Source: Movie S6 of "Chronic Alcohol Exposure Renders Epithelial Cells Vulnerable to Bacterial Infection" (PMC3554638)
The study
The authors grow Caco-2 human intestinal epithelial cells with 0.2% (v/v) ethanol or 0.2% water added daily for about two months, then add various pathogenic bacteria to confluent layers, either intact or scratch-wounded, and film them.

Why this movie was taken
It belongs to the intact (unwounded) layer experiments, one bacterial species at a time. Both layers were infected with Staphylococcus aureus (Newman strain) at about 5 bacteria per cell. Left panel: Control (water-treated). Right panel: EtOH (ethanol-treated). Grey is the transmitted-light image (phase contrast according to the methods). Red is propidium iodide, a nuclear dye kept out by intact cells, so red marks dead or dying cells. One image every 15 min at 200× magnification, played at 15 frames per second; the printed clock runs from 0 to about 30 h. No scale bar is shown.

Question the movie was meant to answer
During infection with S. aureus, does cell death in the layer differ between ethanol-treated and control cells, and if so in timing or amount?

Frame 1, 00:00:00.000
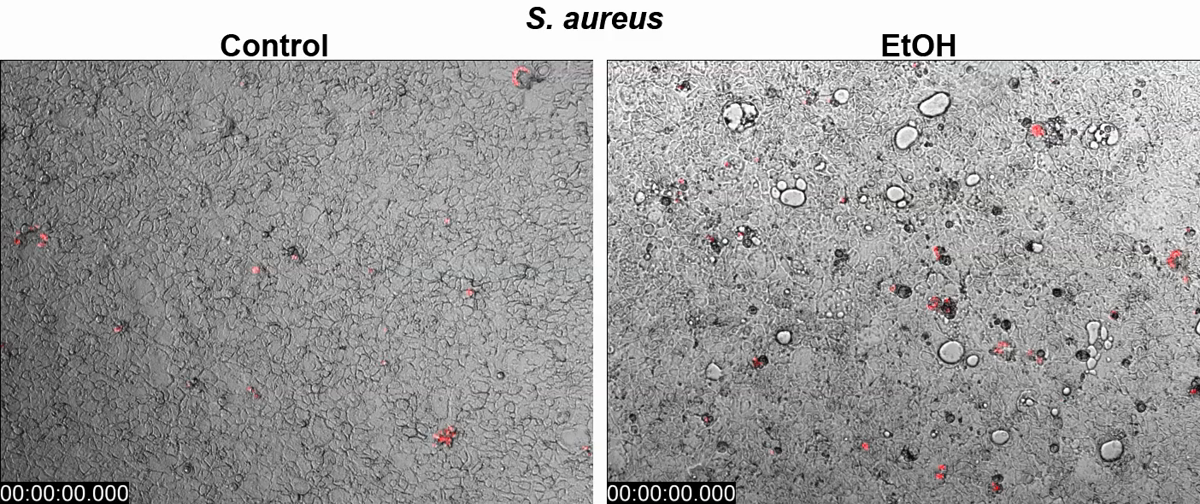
Two sheets of Caco-2 cells, a human colon carcinoma line that behaves like absorptive gut lining, are meeting *S. aureus*. In a confluent Caco-2 layer, tight junctions seal neighbouring cells together, and dying cells are normally extruded while neighbours close the gap. From other work, *S. aureus* can break such a barrier with secreted toxins, notably alpha-toxin, which binds ADAM10 on host cells, forms membrane pores and promotes E-cadherin cleavage [PMC3717774]. Propidium iodide enters once a membrane fails and binds nucleic acid, so it reports late death, not early injury. The experiment asks whether two months of ethanol changes when, or how many, cells reach that point.

At time zero both epithelia are essentially continuous and most cells exclude the dye. The control cells form a fairly even mosaic with a few propidium-positive cells or clusters, ordinary turnover in a crowded culture. The ethanol-adapted layer already differs: it carries more dark, rounded bodies, probably shed or dying cells, only some of them propidium-positive, and about one and a half times the stained spots and area. It also holds smooth, clear cavities, single or clustered. The larger ones are two or three cells across, so they are probably fluid-filled lumens or small domes between or beneath cells rather than vacuoles inside one cell. These differences predate any appreciable bacterial effect, so infection must be judged by the rise above each layer's own baseline. Individual bacteria are not resolved.

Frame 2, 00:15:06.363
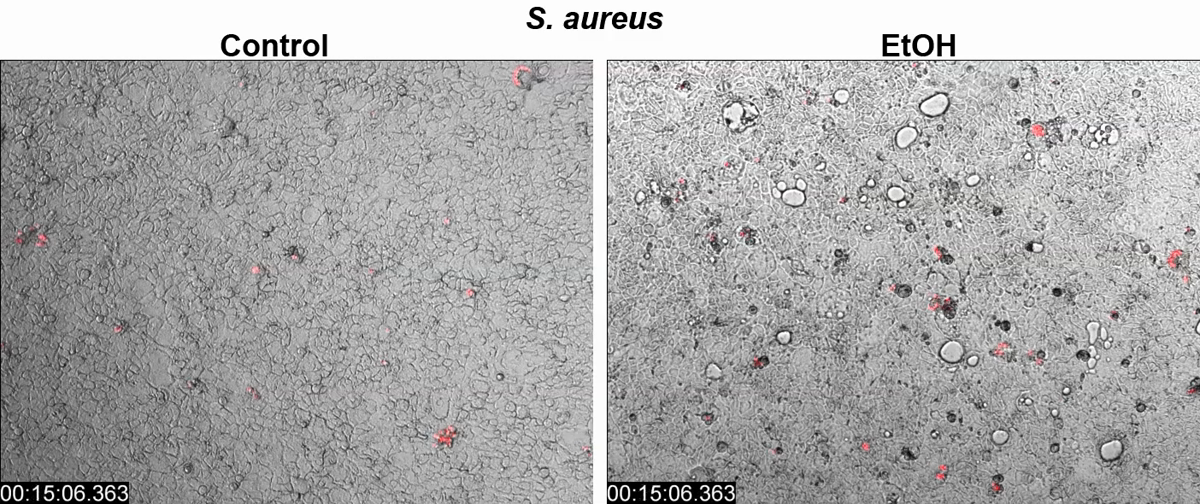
Over this first 15 minutes neither epithelium responds to *S. aureus* with any new membrane failure. In the control layer the same few cells and clusters hold propidium, and their neighbours keep the same outlines with no new gaps. In the ethanol-adapted layer the stained cells are also essentially those seen at the start, and a few dark bodies shift slightly, as loosely attached shed cells would. Most clear cavities there keep their size, but a few small ones already appear, one beside the stained cluster near the upper edge, so fluid is collecting between or beneath cells on a scale of minutes.

The stained cells were therefore already dead or permeable, and the bacteria cause no immediate, widespread membrane rupture. A lag fits the biology: at about five bacteria per cell, the cocci must settle and multiply, and in other work *S. aureus* raises toxin output through agr quorum sensing as its density grows [PMC3717774]. Junction damage or sublethal pores too small to admit propidium could already be starting without showing here. Both layers are still at their propidium baselines.

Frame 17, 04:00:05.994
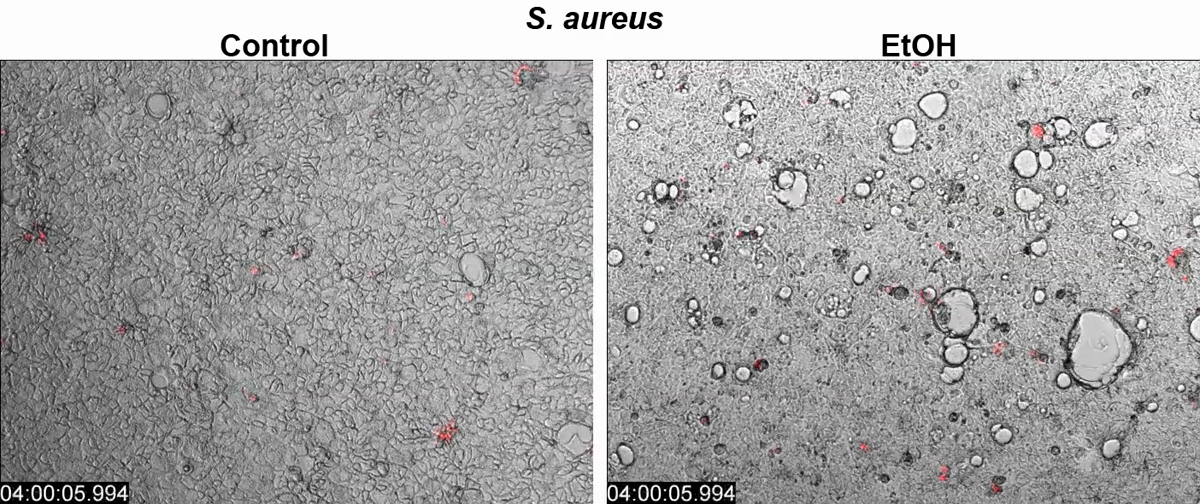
Both epithelia are collecting fluid between or beneath their cells, without a wave of death. The ethanol-adapted layer leads: from about 45 min its clear spaces multiply, and neighbouring ones merge. One cluster becomes a single rounded space many cells wide between 2 h and 2 h 45 min, then changes little; another large one, full by about 1 h 30 min, then shrinks. At the central clump of dark cells, already partly propidium-positive at the start, a further compartment swells up by about 3 h. The control sheet stays closed longer and makes fewer spaces, one at its edge by about 2 h 15 min and one inside the sheet from 2 h 45 min.

The large spaces have bright, smooth interiors, thick dark rims and thin partitions, and they can shrink again, so fluid-filled domes or blisters fit better than open holes from which cells have retracted. Alpha-toxin-driven E-cadherin cleavage could loosen contacts and help fluid in, but it is not needed: in the same study's uninfected movie, rounded spaces also swell and shrink in both layers over hours. Propidium-positive cells do not increase in either layer, so early infection has not visibly killed cells.

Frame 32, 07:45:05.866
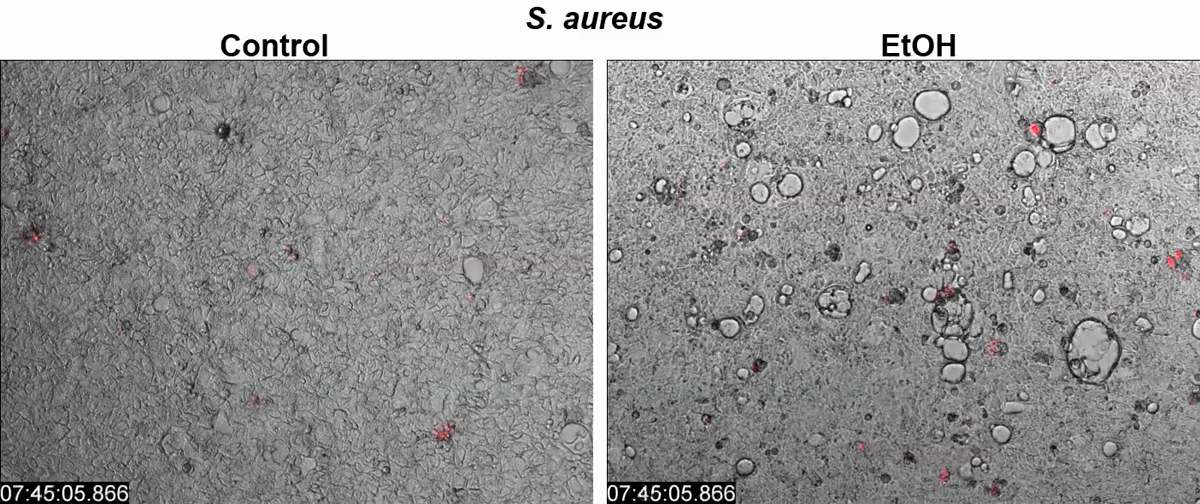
The ethanol-adapted epithelium is still remodelling its clear spaces, while neither layer enters a wave of death. Around 4 h 30 min to 5 h 15 min, one broad space gives way to two taut, rounded compartments that then persist. Around 6 h the compartment at the central dark clump folds and subdivides, and small cavities line up beside the clump. The largest space becomes irregular and smaller, then rounds up inside a smooth rim by 7 h 45 min. Such reshaping, without debris or spreading tears, fits fluid-filled blisters or lumens better than open holes. In other work, Caco-2 cells pump ions and water beneath themselves, lifting domes; epithelial domes also swell and shrink slowly when untreated [PMC10690596], and they could deflate where junctions leak or fluid drains.

The control sheet stays continuous; one dark cluster rounds into a compact, propidium-negative body, probably a cell or cells detaching. Its cell borders look softer, perhaps from flattening, though focus or bacterial turbidity could do this. Propidium-positive cells stay near or below baseline in both layers, so lethal permeabilization remains limited.

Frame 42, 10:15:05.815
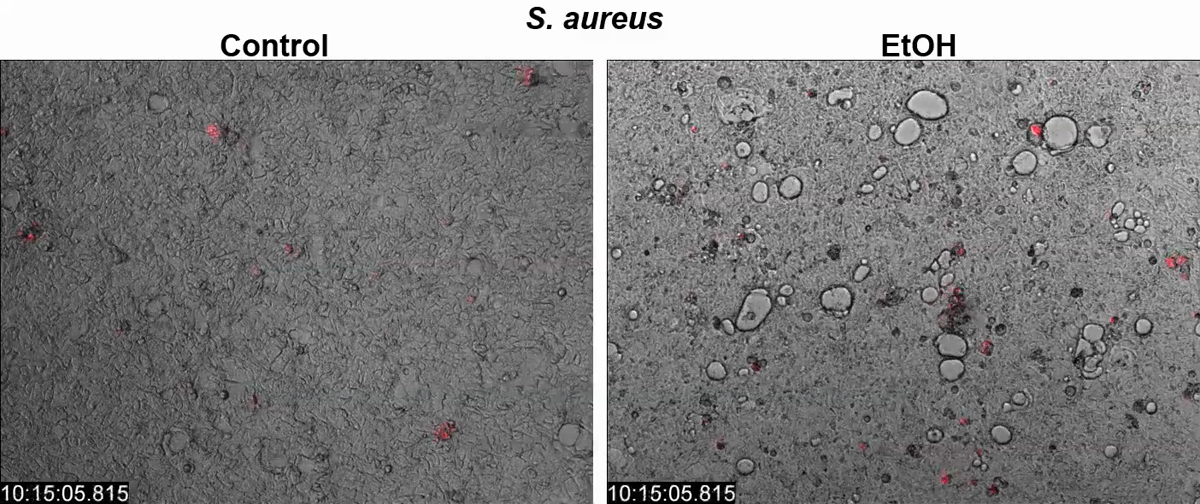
The epithelia are losing some fluid-filled spaces, while membrane failure stays confined to small clusters. In the ethanol-adapted layer, the largest space shrinks from about 8 h 15 min and is a folded, subdivided remnant by 9 h. A central compartment is still round at 8 h 30 min but gone by 9 h, leaving a dark clump with scattered propidium. Collapse within half an hour, without a bare hole, suggests blisters or domes deflating through a leak. Toxin-weakened junctions could be responsible, but so could ordinary dome turnover, since other spaces persist and one beside a smaller neighbour enlarges.

In the control layer, a clear space also shrinks and fades by 9 h. The compact dark body loosens around 9 h 30 min, first takes up propidium at 9 h 45 min and stains clearly by 10 h 15 min. Rounding therefore preceded permeabilization by hours, so those cells were dying, not merely detaching. Elsewhere, propidium-positive cells remain near baseline in both layers.

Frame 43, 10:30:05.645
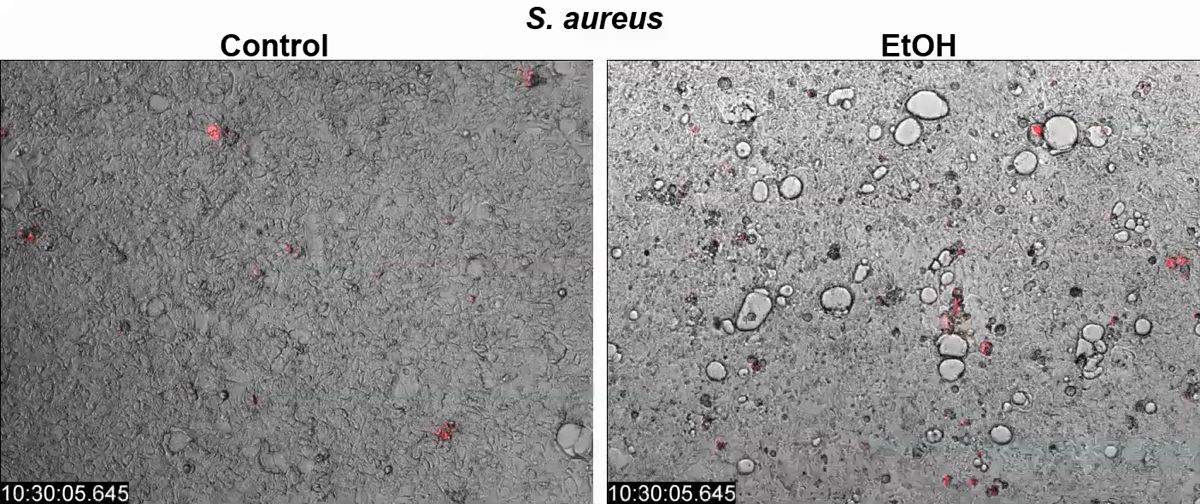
Over these 15 minutes both epithelia largely hold their state, and the clearest change is confined to the site where the ethanol-adapted layer lost its central compartment. There the dark clump loosens and a paler patch opens within it, while propidium becomes sharper in a few of its cells. These cells are probably dying and coming apart, with dye reaching more of their nucleic acid, although the whole ethanol panel brightens in this frame, so part of the contrast gain may be optical. The two rounded compartments directly beside the clump keep their shape, so the damage is not spreading to their walls. A nearby dark cluster shows one small propidium spot, too faint to count as a trend.

In the control layer, the cells that recently became permeable stay stained without recruiting neighbours, and a clear space at the sheet's edge looks better defined, perhaps refilling. Ten and a half hours into infection, neither layer shows widespread lysis.

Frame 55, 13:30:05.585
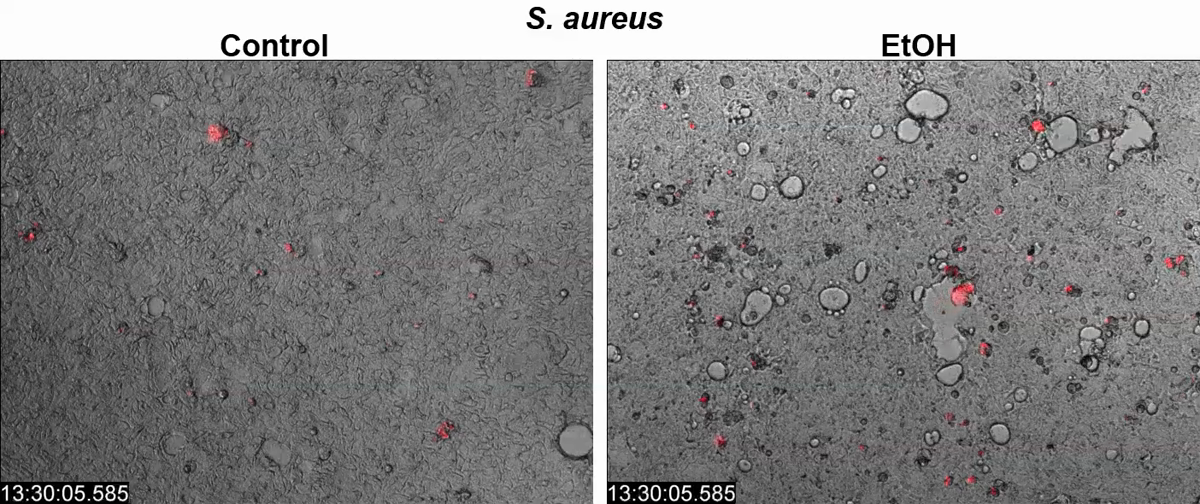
The ethanol-adapted epithelium now appears to be breaching at one site, where stained and dark cells have stood since the start. At this dying clump, a smooth gap opens around 11 h 30 min to 12 h. By 12 h 30 min it has merged with the upper of the two rounded compartments, and by 13 h 30 min its area has roughly doubled from 12 h 15 min; the lower compartment still stands. The gap has a flat floor without the thick dark rim of the blisters, which favours bare substrate. The propidium-positive cells draw together into a bright mass at the margin, as dead cells pulled aside by retracting neighbours would.

Near the upper edge, a faint space at 11 h becomes clear by 11 h 30 min, then spreads into an angular, ragged outline with almost no propidium at its border. A tear under tension is possible, but its bright interior and dark rim match the blisters nearby, so fluid lifting an unevenly attached sheet is more likely. Several dark bodies also turn propidium-positive, a modest rise, while one group of small cavities collapses.

The control sheet stays closed with few propidium-positive cells; its edge space loses an internal partition and rounds up, consistent with refilling.

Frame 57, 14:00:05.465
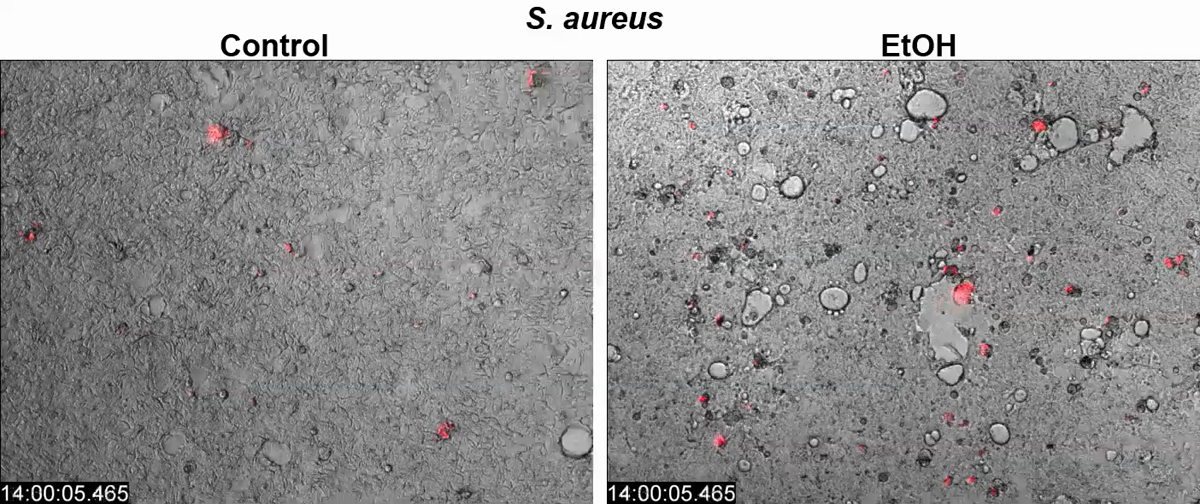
The ethanol-adapted epithelium keeps pulling back from its central breach, slowly and mostly in the last 15 minutes, when the gap grows by roughly a third. The rounded outline inherited from the merged compartment becomes angular, with a thin oblique strand near its lower end. This fits an edge under uneven tension, the strand perhaps being a remnant of the old wall. The compartment below still stands, and the propidium-positive mass at the margin compacts into a rounder body, as dead cells losing their attachments would. The ragged space near the upper edge barely changes. One small cavity on the far side of the layer shrinks, and a propidium spot appears beside the large upper space: isolated events, not a wave of death.

The control sheet stays closed, with the same propidium-positive cells. Smoother patches appear along its upper edge together with a sudden brightening of the panel, so they could be cells beginning to lift or flatten, or only a change in how the sheet is imaged.

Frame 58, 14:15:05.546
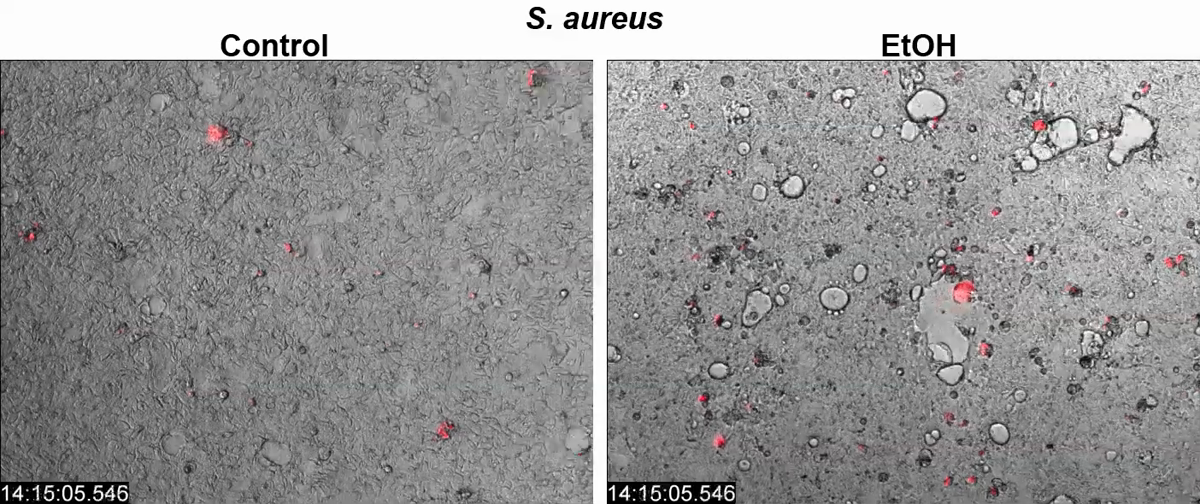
Both epithelia redistribute fluid or loosen locally in this interval, without new widespread membrane failure. In the ethanol-adapted layer, a small pocket between the large rounded space near the upper edge and its smaller neighbour swells into a distinct compartment, making a chain of thin-walled spaces. Just above, cells appear to part around another clear patch crossed by taut strands. Panel brightening exaggerates the contrast, but the new outlines are real. Fluid pushing into weakened cell contacts would fit, as would cells pulling apart under tension. The propidium-positive body beside the chain does not recruit neighbours.

Other spaces shrink or fold: the companion of the largest upper cavity becomes somewhat smaller, and a round cavity toward the layer's far side breaks into an irregular one. The central breach and the ragged upper space barely widen.

In the control sheet, the rounded edge space loses its dark rim and crumples into a flatter, irregular patch within 15 minutes, with only one small propidium spot at its lower margin, probably a dome deflating. At the upper edge a pale, textured patch becomes distinct, probably cells lifting. Such turnover is therefore not unique to ethanol-adapted cells.

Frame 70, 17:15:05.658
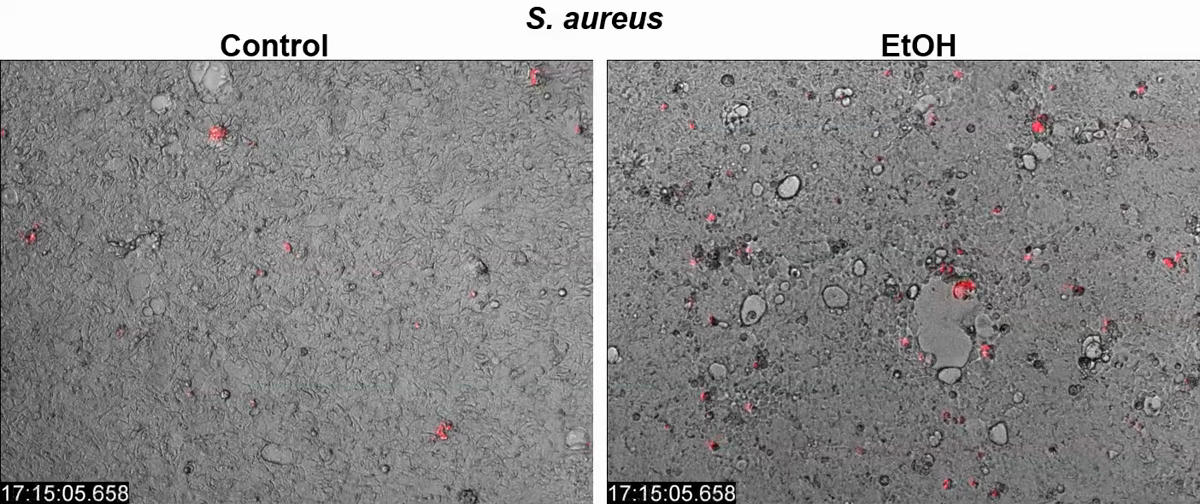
The ethanol-adapted epithelium is losing its fluid-filled spaces one after another, with only a few new propidium-positive cells. The ragged space near the upper edge holds until about 15 h, is much reduced by 15 h 15 min and almost gone by 17 h 15 min, with textured layer where it stood, which fits a deflating dome or a resealed gap. The largest upper cavity collapses by about 16 h 45 min, leaving faintly propidium-positive cells, and the main chain compartment fades soon after. Leaky junctions, perhaps toxin-weakened, or failing ion transport could drain them; sharp outlines elsewhere rule out dimming alone.

The central breach persists and behaves differently: it loses its oblique strand by about 15 h 15 min and keeps widening slowly, by roughly a quarter between 15 h 15 min and 17 h 15 min, so neighbouring cells are still retracting.

The control sheet also turns over fluid: its edge space is taut again by 14 h 30 min and collapses between 16 h 30 min and 16 h 45 min, while the clear space at the upper edge enlarges. Dark cells draw together beside a pale patch, mostly propidium-negative, possibly early local detachment.

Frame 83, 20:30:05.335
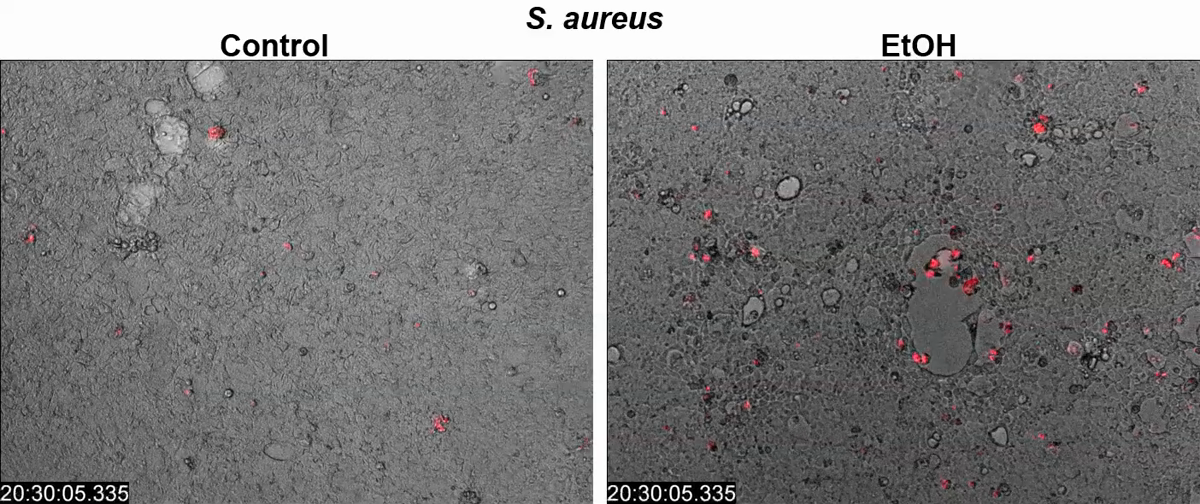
The ethanol-adapted epithelium continues its retreat around the central breach, now with a modest, local rise in membrane failure. The main opening grows by about 40% over these three hours. The lower rounded compartment merges into it between 17 h 45 min and 18 h 15 min. From 18 h 15 min a second gap opens on the far side of the dead clump and widens, leaving propidium-positive cells strung between the two openings. Dead cells probably no longer hold tension, so living neighbours pull away. A cavity beside the breach also enlarges behind a thin, dark wall. Toward the layer's far side, a cavity cluster collapses by 19 h 30 min, and a few nearby cells then take up dye, some faintly. Across the layer the stained area rises by about 40%, mostly after 19 h.

The control sheet lifts or loosens without dying: one clear patch expands from about 17 h 30 min and another from about 18 h 15 min, reaching the dark cells by 20 h 30 min, while a third near the far upper corner comes and goes. Their textured interiors favour raised domes over bare holes. The earlier pale patch below those cells fades, arguing against early detachment there.

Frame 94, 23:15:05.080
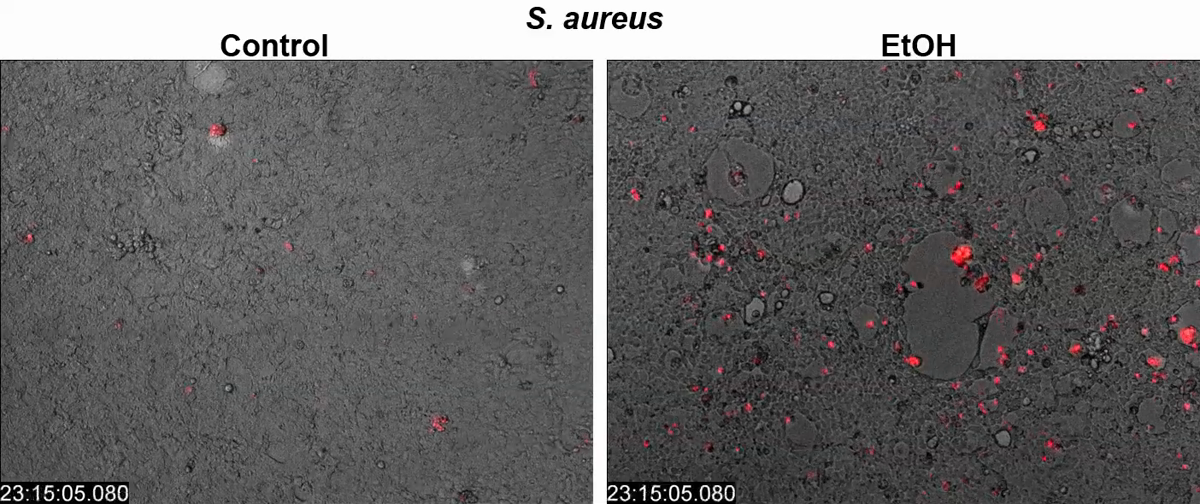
The ethanol-adapted epithelium is now moving from local breaches to layer-wide failure, with membrane rupture rising clearly above its baseline. The climb is steady rather than sudden: over this interval the propidium-stained area grows about two and a half times and the number of stained spots roughly doubles. Many are small cells across the sheet, densest around the central breach and toward the far side, where bright clusters form by 22 h 45 min.

The central breach absorbs the second gap at about 20 h 45 min as the dead cells strung between them gather into one compact mass, and it keeps widening, to nearly one and a half times the two openings together. New rounded spaces also open away from it. One is faint by 20 h 45 min and well defined by 21 h 15 min to 21 h 30 min, with a partly stained clump left inside; others follow on the far side. Their flat floors resemble the breach rather than the bright-rimmed cavities, so living neighbours are probably retracting around dying cells, though blisters remain possible. Accumulating toxin could drive both adhesion loss and lysis.

The control sheet shows no comparable rise. Its two expanding patches vanish between 21 h and 21 h 30 min, leaving textured epithelium and no new propidium, which supports deflating domes.

